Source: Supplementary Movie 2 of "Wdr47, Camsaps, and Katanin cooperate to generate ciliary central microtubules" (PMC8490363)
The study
The authors ask what the WD40-repeat protein Wdr47 does in the motile cilia of mouse multiciliated cells, using cultured ependymal cells, knockout mice, live imaging and electron microscopy.

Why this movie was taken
It belongs to an add-back experiment. Ependymal cells from Wdr47-/- mouse embryos (E18.5) were infected with lentivirus one day before serum starvation, which starts multicilia formation, and filmed live at day 10. Left panel: cells given Centrin1-GFP, the negative control. Right panel: cells given GFP-Wdr47. The movie opens with a dark fluorescence view, apparently the GFP signal, shown in grey; the later grey view appears to be transmitted light of the same fields, in which cilia are seen without a colour marker. Cyan arrowheads mark the GFP-positive cells; other cells in the field are not marked. Recorded at 140 frames per second (about 7 ms per frame) and played at 10 frames per second; a clock in ms is printed in the transmitted-light view, reading 693 ms at the end. No scale is given.

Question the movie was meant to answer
How do the cilia of the marked cells move in each panel, and does the movement differ between the two?

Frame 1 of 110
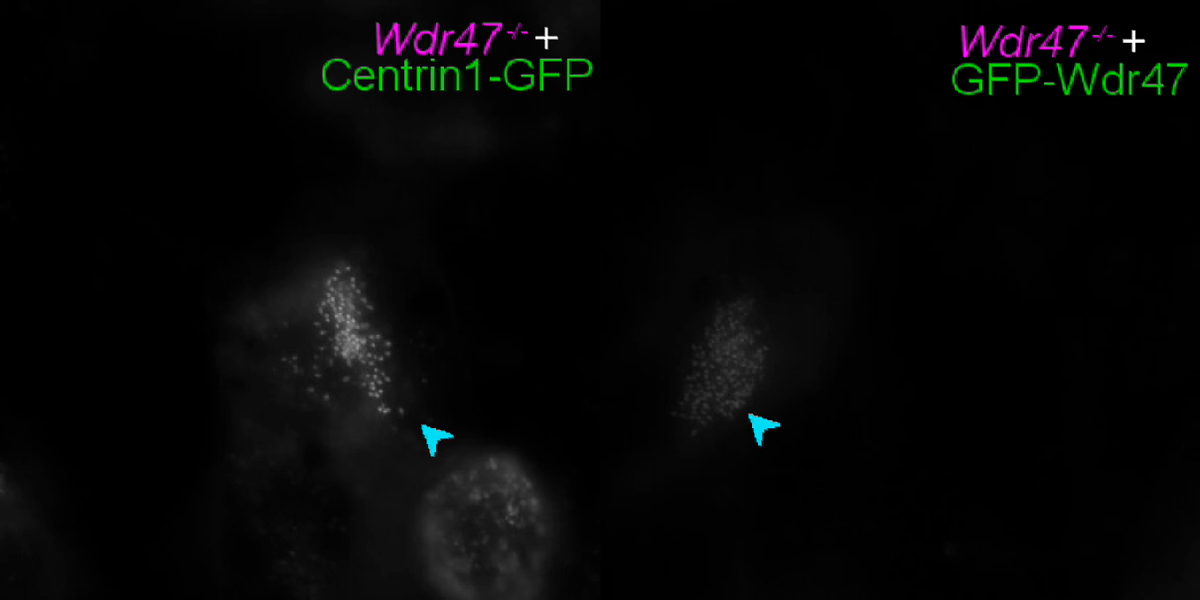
Multiciliated ependymal cells line the brain ventricles and push cerebrospinal fluid with dozens of motile cilia, each growing from a basal body docked at the apical membrane. In a normal 9+2 cilium, dynein arms slide the outer doublets past each other, while the central pair and radial spokes help confine bending to a back-and-forth plane. In other systems, cilia lacking the central pair often rotate or stall. Both cultures here lack Wdr47, so the test is whether returning it changes the beat, with Centrin1-GFP controlling for infection and GFP expression.

Both marked cells have already amplified their basal bodies or built structures associated with them. Centrin1, a centriole protein, resolves into many separate puncta in an elongated, uneven patch, as expected for a multiciliated cell's basal bodies, so losing Wdr47 has not prevented their mass production. GFP-Wdr47 forms a dimmer but similarly dense punctate patch, suggesting that the restored protein concentrates at ciliary bases or elsewhere in the cilia; this view cannot say which. A rounded neighbour of the control cell also carries diffuse and punctate GFP but is unmarked. GFP shows which cells express each construct; it does not outline cilia, so their motion remains unknown.

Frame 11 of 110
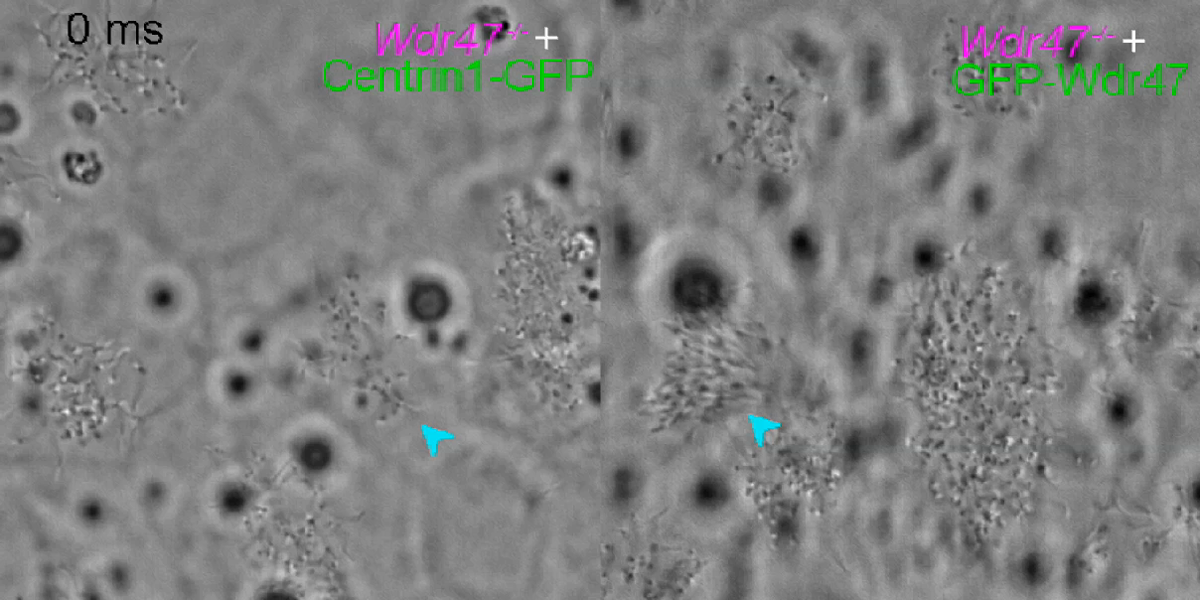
The change of view lets us see the cilia that grow over the GFP patches, and the two marked cells already hold them differently. The cell with GFP-Wdr47 carries a dense tuft whose cilia lean roughly the same way, like combed hair. The Centrin1-GFP cell carries a sparser group seen mostly as dots and short, variously directed segments, so it has built cilia as well as basal bodies. The dots are probably cilia pointing toward the viewer or crossing focus.

The unmarked cells beside the GFP-Wdr47 tuft are a useful internal comparison: they share its dish and fluid yet show the dotted, disordered pattern of the control cell. That makes a cell-by-cell effect of Wdr47 more likely than a culture difference. A shared lean would fit cilia bending in a common plane, perhaps with neighbours coordinated by fluid coupling, but the clock reads 0 ms, and one instant cannot separate beating from static tilt.

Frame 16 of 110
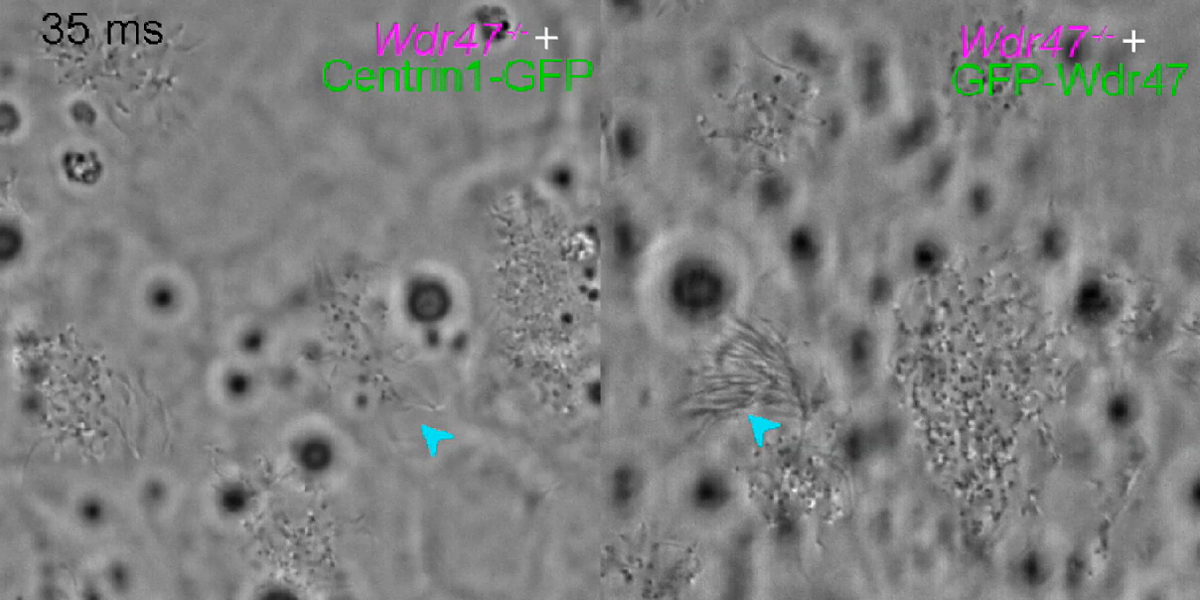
The cell with GFP-Wdr47 is beating its cilia as a group: within 35 ms its short, leaning segments give way to more dot-like profiles, then to streaks, and by 28-35 ms to long, curved, nearly parallel shafts. This rules out a static tilt. The cilia probably pass through a more upright posture and then lie down across the focal plane, as expected when dyneins on one side of each axoneme dominate and bending stays in a common plane. Which stroke this is cannot be told yet.

The Centrin1-GFP cell keeps its scattered dots while a few marginal cilia change angle, and an unmarked cell in that panel swings long, curved cilia around its edge. Cilia without Wdr47 are therefore not simply paralysed. Persistent dots would fit rotation about an upright axis, but also weak movement. The unmarked neighbours of the GFP-Wdr47 cell stay dotted beside its strong sweep, so shared flow does not impose its beat on them.

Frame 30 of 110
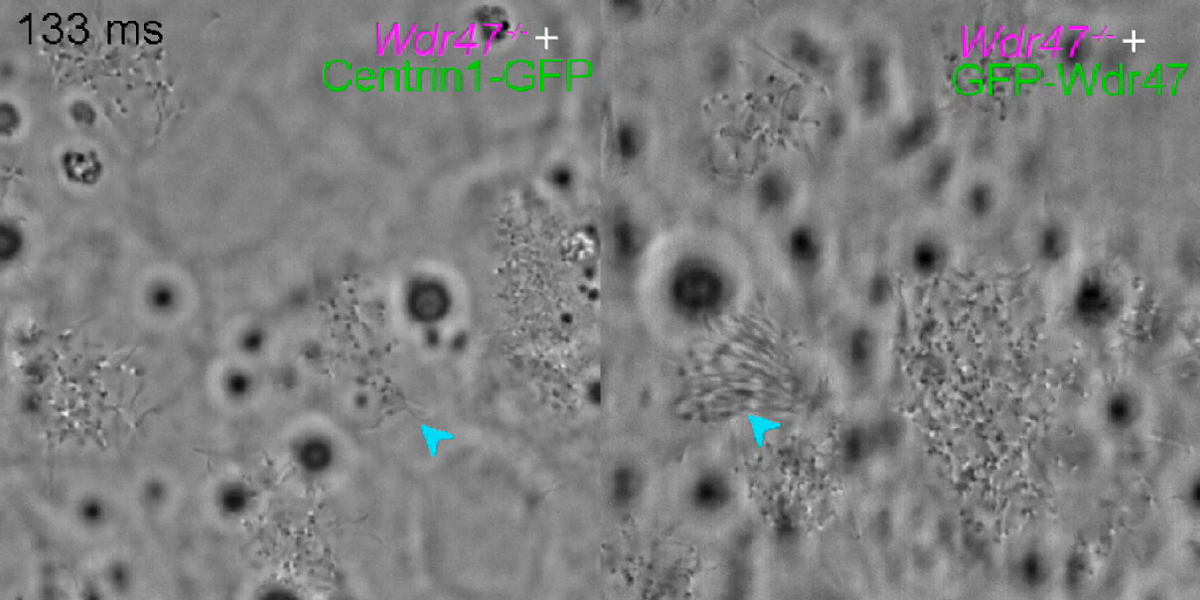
The cell with GFP-Wdr47 repeats its stroke: its cilia lie out as long, aligned shafts at 35 ms, shorten to dots by 63 ms, extend the same way again at 84 ms, and are extending once more at 133 ms. Intervals of about 50 ms suggest 18-20 beats per second. The return to one axis supports a planar beat, with dynein activity probably switching between opposite sides of each axoneme, and the tuft keeps its cilia largely in phase. Which half is the power stroke remains unclear.

The Centrin1-GFP cell circles cilia instead. On one flank a single tip stands at one side of a small ring at 49 ms, passes the top at 77-84 ms, crosses the far side and bottom at 98-119 ms and is back where it began by 126 ms. A longer cilium at the end far from the arrowhead points straight out at 56-63 ms, sideways at 84-98 ms, and straight out again at 119-126 ms, going and returning by different paths. Both run in the same rotational sense but at their own rates. In the same panel an unmarked cell lays its long edge cilia along its margin at 35 and 98 ms and splays them between, so axonemes without Wdr47 stay active but do not hold one bending axis.

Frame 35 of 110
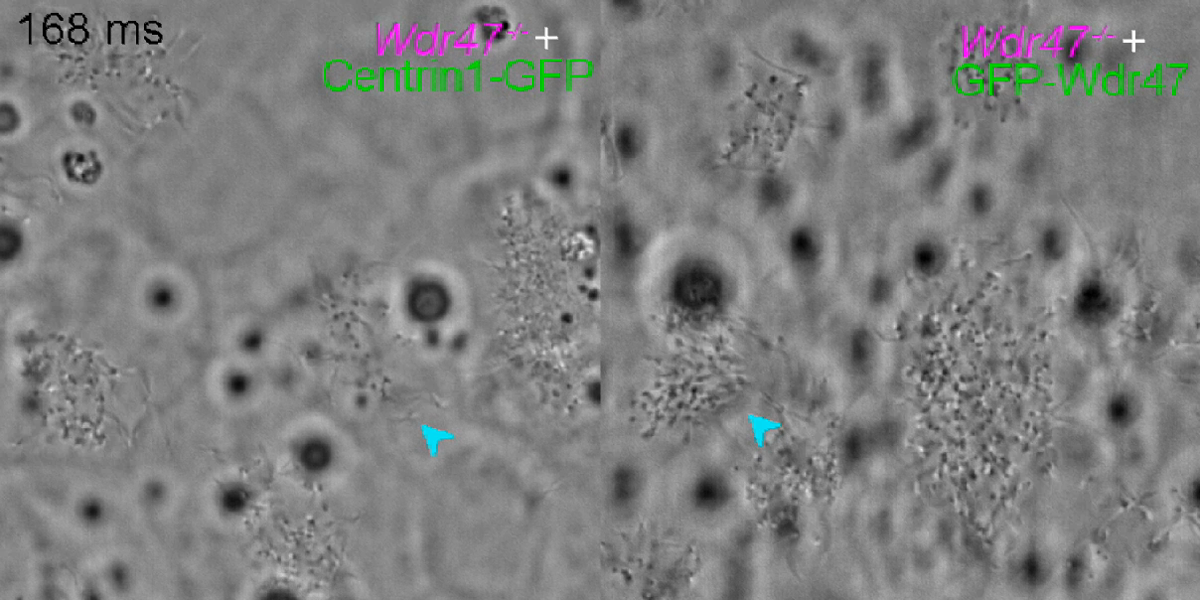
The cell with GFP-Wdr47 drives another half-stroke: its cilia are laid out farthest at 140 ms as long, parallel arcs, then shorten into streaks by 154-161 ms and become mostly dots by 168 ms, with the profiles shifting away from the arrowhead side. The shafts are probably swinging up and back through the focal plane as the opposite set of dyneins takes over. Full extension at about 35, 84 and 140 ms gives a 49-56 ms cycle, so 18-20 beats per second. Dots can therefore be one phase of a planar beat; what sets the other cells apart is that theirs persist.

The Centrin1-GFP cell carries its circling cilia through the next part of their rounds: the flank tip climbs from one side of its ring at 133-140 ms to the top by 154-161 ms, and the long cilium at the far end points sideways again at 161 ms, about 65-70 ms after its last visit. Its unmarked neighbour lays its edge cilia down again at 161 ms, after 35 and 98 ms, roughly 16 cycles per second. Cilia without Wdr47 can thus cycle rhythmically, partly together within one cell, yet each follows a loop and no shared axis appears.

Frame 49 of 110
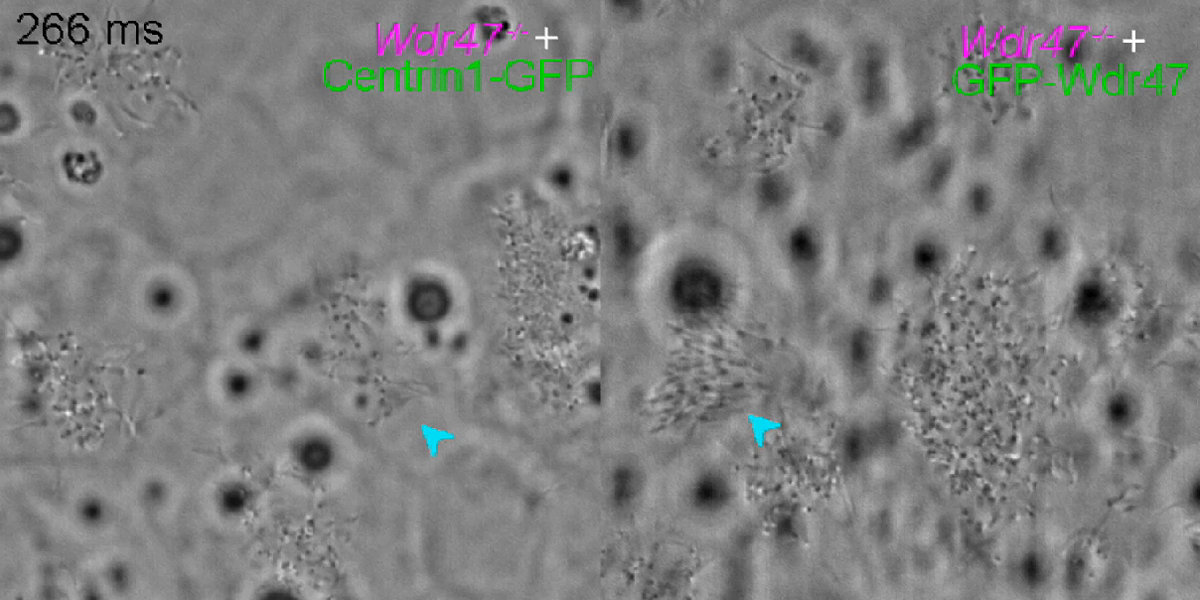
The cell with GFP-Wdr47 goes through about two more strokes along the same axis, so its dyneins are probably still switching sides in a regular alternation. Its cilia go from dots at 168 ms to a full fan by 189-196 ms, are already shortening at 203 ms, lie out again as a curved, parallel fan at 245-252 ms and are short streaks at 266 ms. The repeat remains near 50-55 ms. Dots to fan takes 21-28 ms, about half a cycle, so neither half-stroke stands out as the quick one and the power stroke cannot be named.

The Centrin1-GFP cell keeps circling. The flank tip leaves the top of its ring after 168 ms, passes the bottom near 203 ms and is at the top again by 238 ms, while the long cilium at the far end points straight out at 189 and 245-252 ms and sideways at 224 ms. The first takes about 80 ms per turn and the second about 65 ms, so these two cilia run slower than the Wdr47 tuft and out of step with each other. Wdr47 loss therefore goes with a changed path and, in these two cilia at least, a slower tempo.

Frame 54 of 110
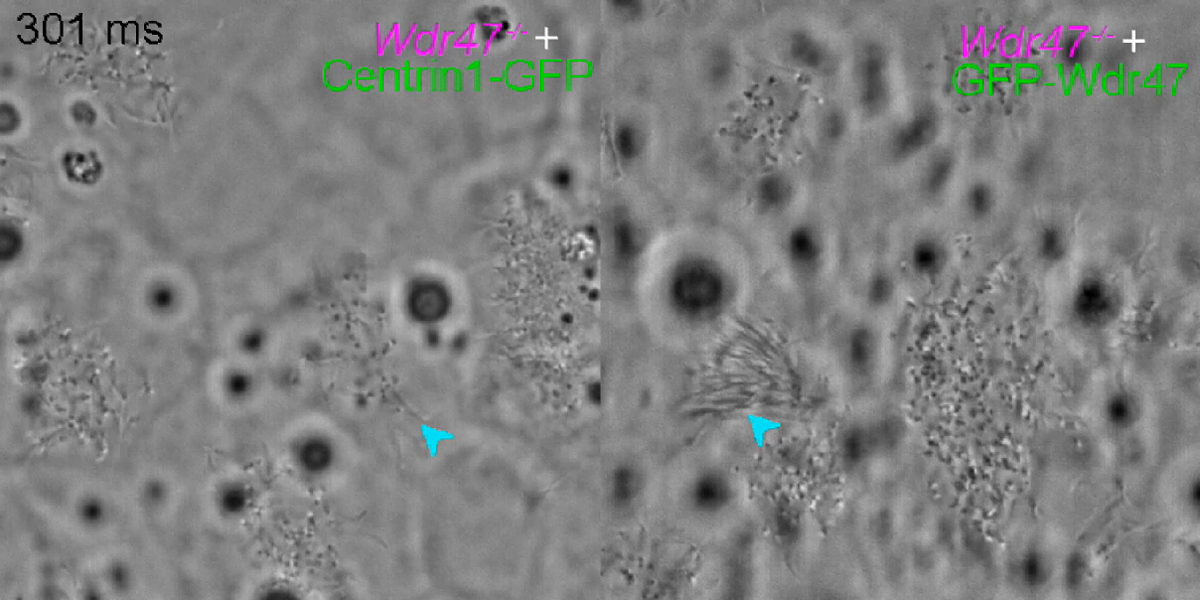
The cell with GFP-Wdr47 completes another stroke on schedule, reaching full extension at 301 ms, about 50-55 ms after the last. Its cilia show as dots at 273 ms, when they lie farthest from the arrowhead side, then as blurred streaks at 280 ms, dots again at 287 ms and a long, curved fan by 294-301 ms. The profiles move toward the arrowhead at every one of these steps, so the streaks belong to the forward sweep. The tuft was probably at its far turning point at 273 ms, then swung up through the upright and lay down on the other side as dyneins on opposite sides of each axoneme took turns. The whole sweep takes about 28 ms, half a cycle.

The Centrin1-GFP cell moves its cilia round instead of across. The flank tip passes the bottom of its ring at 280-287 ms and has reached the side by 301 ms, and the long cilium at the far end points sideways at 287 ms, one turn after 224 ms. No shared fan appears, and the two cilia are at different points of their loops at the same moment.

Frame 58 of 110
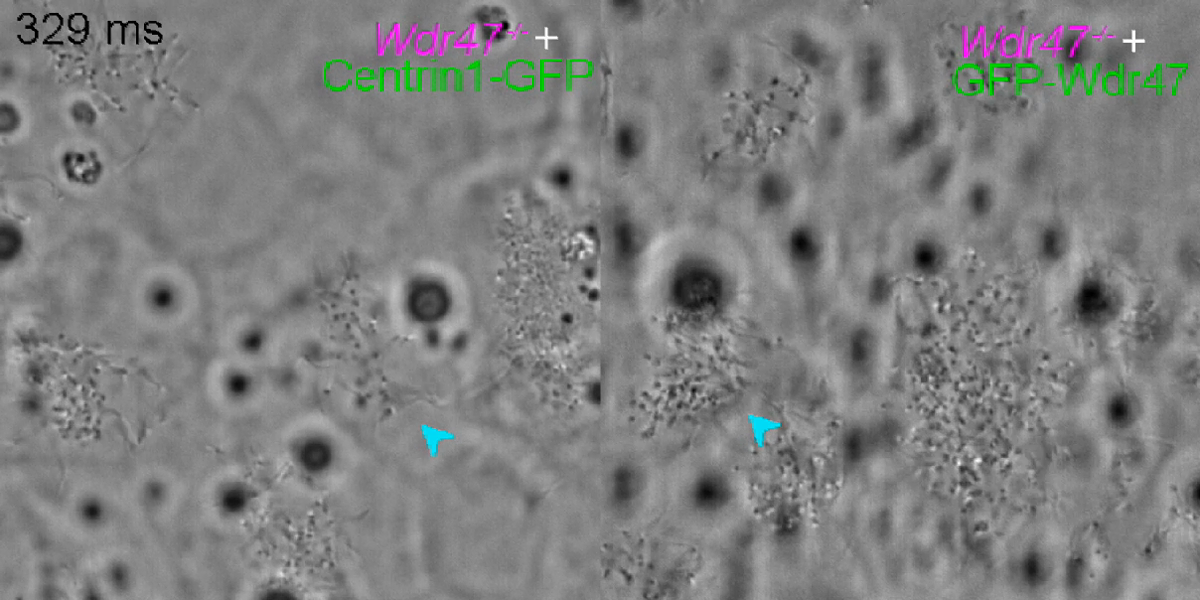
The cell with GFP-Wdr47 is taking its cilia back out of the extended position. The shafts stay long and curved at 308 ms, break into short oblique streaks by 315-322 ms and are mostly dots by 329 ms, while the in-focus profiles withdraw from the arrowhead side. The cilia are probably rising through the focal plane and swinging over to the opposite side. Fan to dots takes about 28 ms here, as it did from 140 to 168 ms, and the preceding sweep from dots at 273 ms to fan at 301 ms took the same. The two half-strokes are therefore close to equal in duration, and timing alone does not name the power stroke; flow tracers would be needed.

The Centrin1-GFP cell keeps its circling cilia going through the same interval: the flank tip moves from the side of its ring to the top, and the long cilium at the far end stands straight out at 308-315 ms with its tip curling over by 322 ms. Its unmarked neighbour splays and curves long edge cilia by 315-329 ms, so axonemes lacking Wdr47 remain active. The dotted cell touching the tuft still does not follow its swing.

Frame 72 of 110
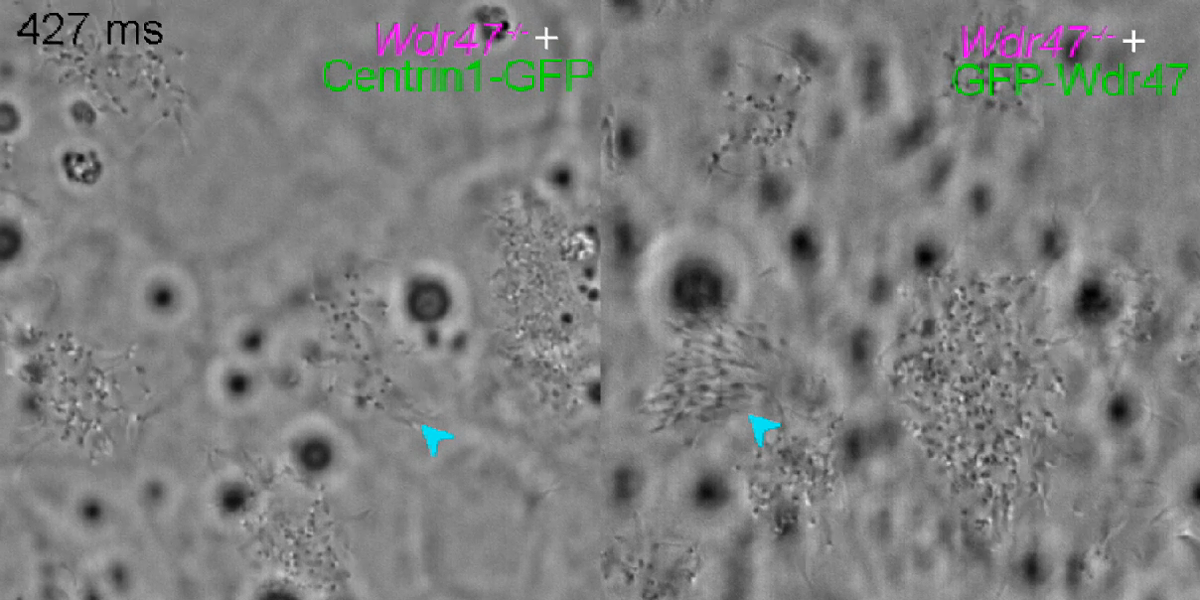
The cell with GFP-Wdr47 makes two more strokes along the same axis, so its dyneins probably keep alternating sides. The tuft goes from dots at 329 ms through streaks to a long, curved fan at 357 ms, is back to dots at 378-385 ms, fans out again at 406-413 ms and is shortening by 420-427 ms. Two cycles since 301 ms give about 53 ms each, or 18-19 beats per second. Dots to fan and fan to dots each take 21-28 ms, so neither half can be called the power stroke.

The large dotted cell across the gap from the tuft is also active: long cilia lie along its near edge at 329-343 ms, are indistinct at 378 ms and return at 392-413 ms, roughly 13 cycles per second. Its interior never combs into a fan, which suits circling about upright axes better than weak, irregular twitching. The Centrin1-GFP cell circles openly: its flank tip goes from the bottom of its ring at 364 ms to the side at 378 ms and the top by 406 ms, and its far-end cilium points sideways at 357 ms, straight out at 378-385 ms and sideways again at 420 ms.

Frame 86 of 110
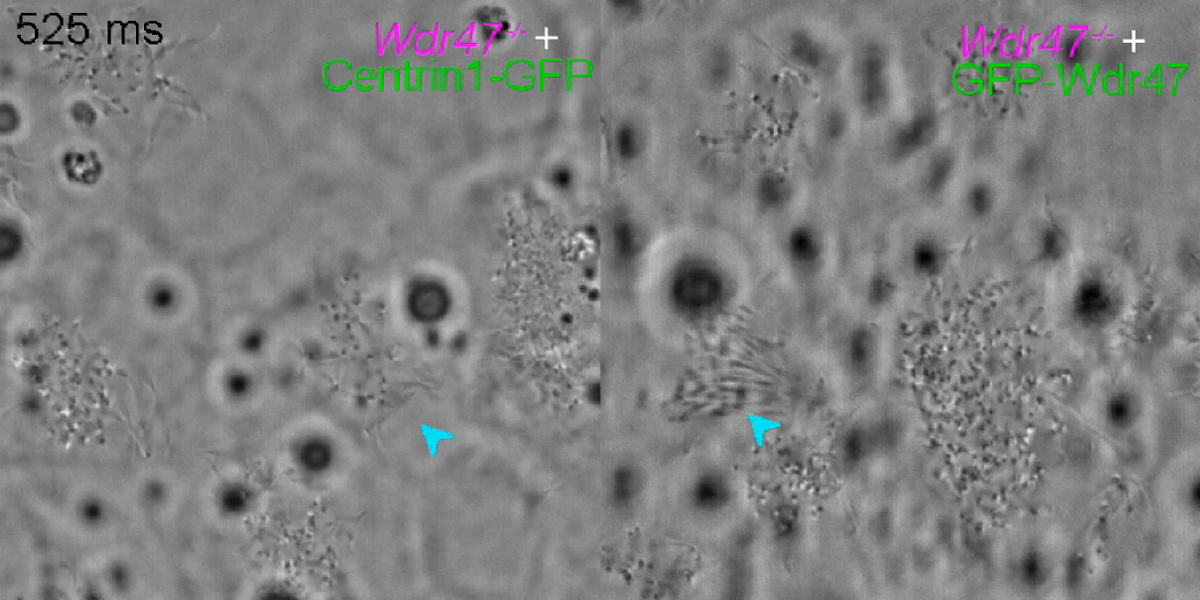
The cell with GFP-Wdr47 keeps its stroke almost metronomic. Its cilia go from oblique streaks at 441 ms to a long, curved fan at 462 ms, break into short streaks and then dots by 490 ms, fan out again at 511 ms and are shortening at 525 ms. Counting from 35 ms, nine strokes average about 53 ms, or 18-19 per second, all along one axis, as expected if dynein activity keeps switching between opposite sides of each axoneme. Dots to fan takes about 21 ms here and fan to dots about 28 ms, too close at this sampling to identify a power stroke.

The large dotted neighbour shows long cilia along its near edge again at 476-490 ms, roughly 80 ms after the last time, in keeping with about 13 cycles per second. The Centrin1-GFP cell takes its flank tip from the bottom of its ring at 448 ms past the side to the top by 483-490 ms and round toward the bottom again by 525 ms, while its far-end cilium points straight out at 441 ms, sideways at 483-490 ms and straight out at 511 ms. Cells without Wdr47 thus remain active, and they differ in lacking a common bending axis and in cycling more slowly.

